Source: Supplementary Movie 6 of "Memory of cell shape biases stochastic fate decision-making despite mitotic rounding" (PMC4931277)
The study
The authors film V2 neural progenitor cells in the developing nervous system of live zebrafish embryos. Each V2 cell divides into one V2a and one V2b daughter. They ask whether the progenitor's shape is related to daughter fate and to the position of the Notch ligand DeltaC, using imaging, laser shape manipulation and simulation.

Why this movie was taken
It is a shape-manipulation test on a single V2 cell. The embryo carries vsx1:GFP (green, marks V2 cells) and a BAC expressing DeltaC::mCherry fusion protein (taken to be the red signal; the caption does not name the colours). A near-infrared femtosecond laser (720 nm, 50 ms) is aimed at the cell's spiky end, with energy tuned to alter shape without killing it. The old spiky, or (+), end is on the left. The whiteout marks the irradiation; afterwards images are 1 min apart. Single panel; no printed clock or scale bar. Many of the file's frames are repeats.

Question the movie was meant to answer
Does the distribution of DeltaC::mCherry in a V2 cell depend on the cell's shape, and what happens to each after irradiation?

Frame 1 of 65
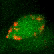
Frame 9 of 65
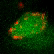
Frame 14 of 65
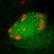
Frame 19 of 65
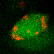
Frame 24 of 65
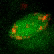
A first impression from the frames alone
Shape polarity reverses after irradiation, but DeltaC bias is lost rather than reversed. Seen: the original spike carries most clustered DeltaC. After irradiation that end is blunt, and by frames 59-62 the opposite end is a sharp point lined with DeltaC, yet strong patches remain at the old end and along the neighbour-facing flank. Inference: shape may influence ligand, but a second element (retained cortical anchor, slower relocation or a contact cue) keeps DeltaC at the old pole. A rule that DeltaC follows the narrowest end does not predict this split. It could also be a transitional state cut off by the end of the movie.

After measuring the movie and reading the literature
DeltaC gathers at new tip, old end lingers
In the one zebrafish progenitor filmed, after a laser blunted its pointed end and the opposite end became pointed, the signal protein DeltaC built up at the new point while roughly half or more of the old end's signal stayed, so about ten minutes later its lopsidedness was largely evened out, and whether it truly flipped cannot be told from this film.

A V2 progenitor carries more of the Notch ligand DeltaC at its pointed end. A laser blunted that point and this cell grew a point at the other end. Did DeltaC follow?

What the film cannot test comes first. There is one irradiated cell, apparently one optical section, 12 distinct images, and no sham control, contact marker, 3D stack or fate. Cause and mechanism are untested.

Seen: the shape flips. The left tip widens from 8.2 to 11.5 px and the right narrows from 13.6 to 7.7. DeltaC ends up split. The old half held 68% of the red before, 52% in the first image after, 39-43% in frames 39-49, and about half at the end. The new/old pole ratio rose from 0.32 to 1.46. The old pole kept 67% of its signal, 50% when scaled to cell GFP, or 96% by thirds. The lower flank grew about sixfold. So the first reader saw the split correctly.

Is the bias reversed or only lost? Not decided. The centroid moves from -0.28 to +0.095 on average in the last five images, and frames 39-49 exceed a uniformly labelled outline. But in the final image the excess over that outline is nil in 8 of 8 segmentations, and the time trend is not significant once serial order is respected (1-2 of 11 shifts). Against that, pole boxes and the GFP-weighted centroid favour the new end. Single-image errors are about +/-0.4, and the plane may have shifted at the laser step.

The simplest account is partial redistribution, perhaps unfinished. One unirradiated cell supports it: after rounding, its old-spike half holds more DeltaC in 14 of 14 images. Three facts oppose a simple slow process: the largest step is complete in the first image after the laser, the centroid recedes as the new point sharpens, and Fig. 5c shows quick decay in most of 22 rounding cells. A dedicated anchor or contact cue remains untested; the paper's neighbour-damage control scored fate only.

The paper calls this movie translocation and enrichment at the new end. Fig. 5d prints its stills, residue visible, and 79% of 24 cells have their 3D centroid toward the new end. That supports the authors' direction across cells and speaks against a general failure to reverse. When the axis did not change, 88% of 16 cells kept DeltaC on the (+) side. What a sign score leaves open, and the passages read do not report, is how complete the shift is. For this one cell it was incomplete: a modest caveat, not a contradiction.

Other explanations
(1) Sampling, focus or laser disruption at the frame 1-9 step, then patch noise. For: new debris, corner green halved, red and GFP rise, trend not significant. Against: neighbour GFP stable; pole-box ratio stays above 0.7 in 11 of 11 post images. About 25%, and it may contribute to the best account.
(2) Nearly uniform membrane label on a pointed outline. For: final image excess -0.02 to +0.01 in 8 of 8 segmentations. Against: frames 39-49 exceed the rim by +0.07 to +0.14, and the intact cell by -0.24 to -0.35, with wide errors. About 15% as the whole account.
(3) Anchor or contact cue holds DeltaC at the old pole (first reader). For: old-pole patches in 11 of 11 post images; growing flank signal. Against: no contact or cortex marker, and the patches rearrange each minute. Supp. Fig. 2 shows fate bias surviving damage to neighbours, but that scores fate, not DeltaC, so it does not exclude this. About 5%.
(4) New delivery at the new pole rather than transfer. For: total red up 1.75x. Against: cell GFP up 1.35x, so part may be optical. A mechanism inside the best account, not separable here.

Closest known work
Nearest: PMC4931277 (source, opened). Same cell; it already gives the DeltaC shift toward the new end (79% of 24) and displays the residue in Fig. 5d. Left as new: only the size and time course of the split in this one cell.
PMC5011986 (passages opened): same V2 cells and laser work, predicts division timing; no DeltaC passage returned.
PMC5783611 (passages opened): actomyosin-dependent cortical retention of Miranda in fly neuroblasts; other protein, no shape flip.
PMC4632190 (passages opened): TlpA gathers at curved bacterial membrane and large arrays then stay at poles; other kingdom, similar logic.
PMC7521479 (passages opened): interphase shape can orient the spindle without a physical memory; not DeltaC.
Five searches showed no paper measuring residual Delta at an old pole after a shape flip; titles and abstracts only.

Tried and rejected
A check segmentation merged the neighbour in many images; discarded. Repeated frames excluded. Global display gain rejected as sole cause of the red rise. Naive trend p 0.007 withdrawn after circular shift gave 0.09-0.18. Movie 5 long-axis shares in a check are unreliable because the axis of a round cell is arbitrary; replaced by a fixed axis in a check, so the earlier comparison of step jitter between movies is withdrawn too. Permuted-rim null is about +/-0.4 wide and cannot decide single images.

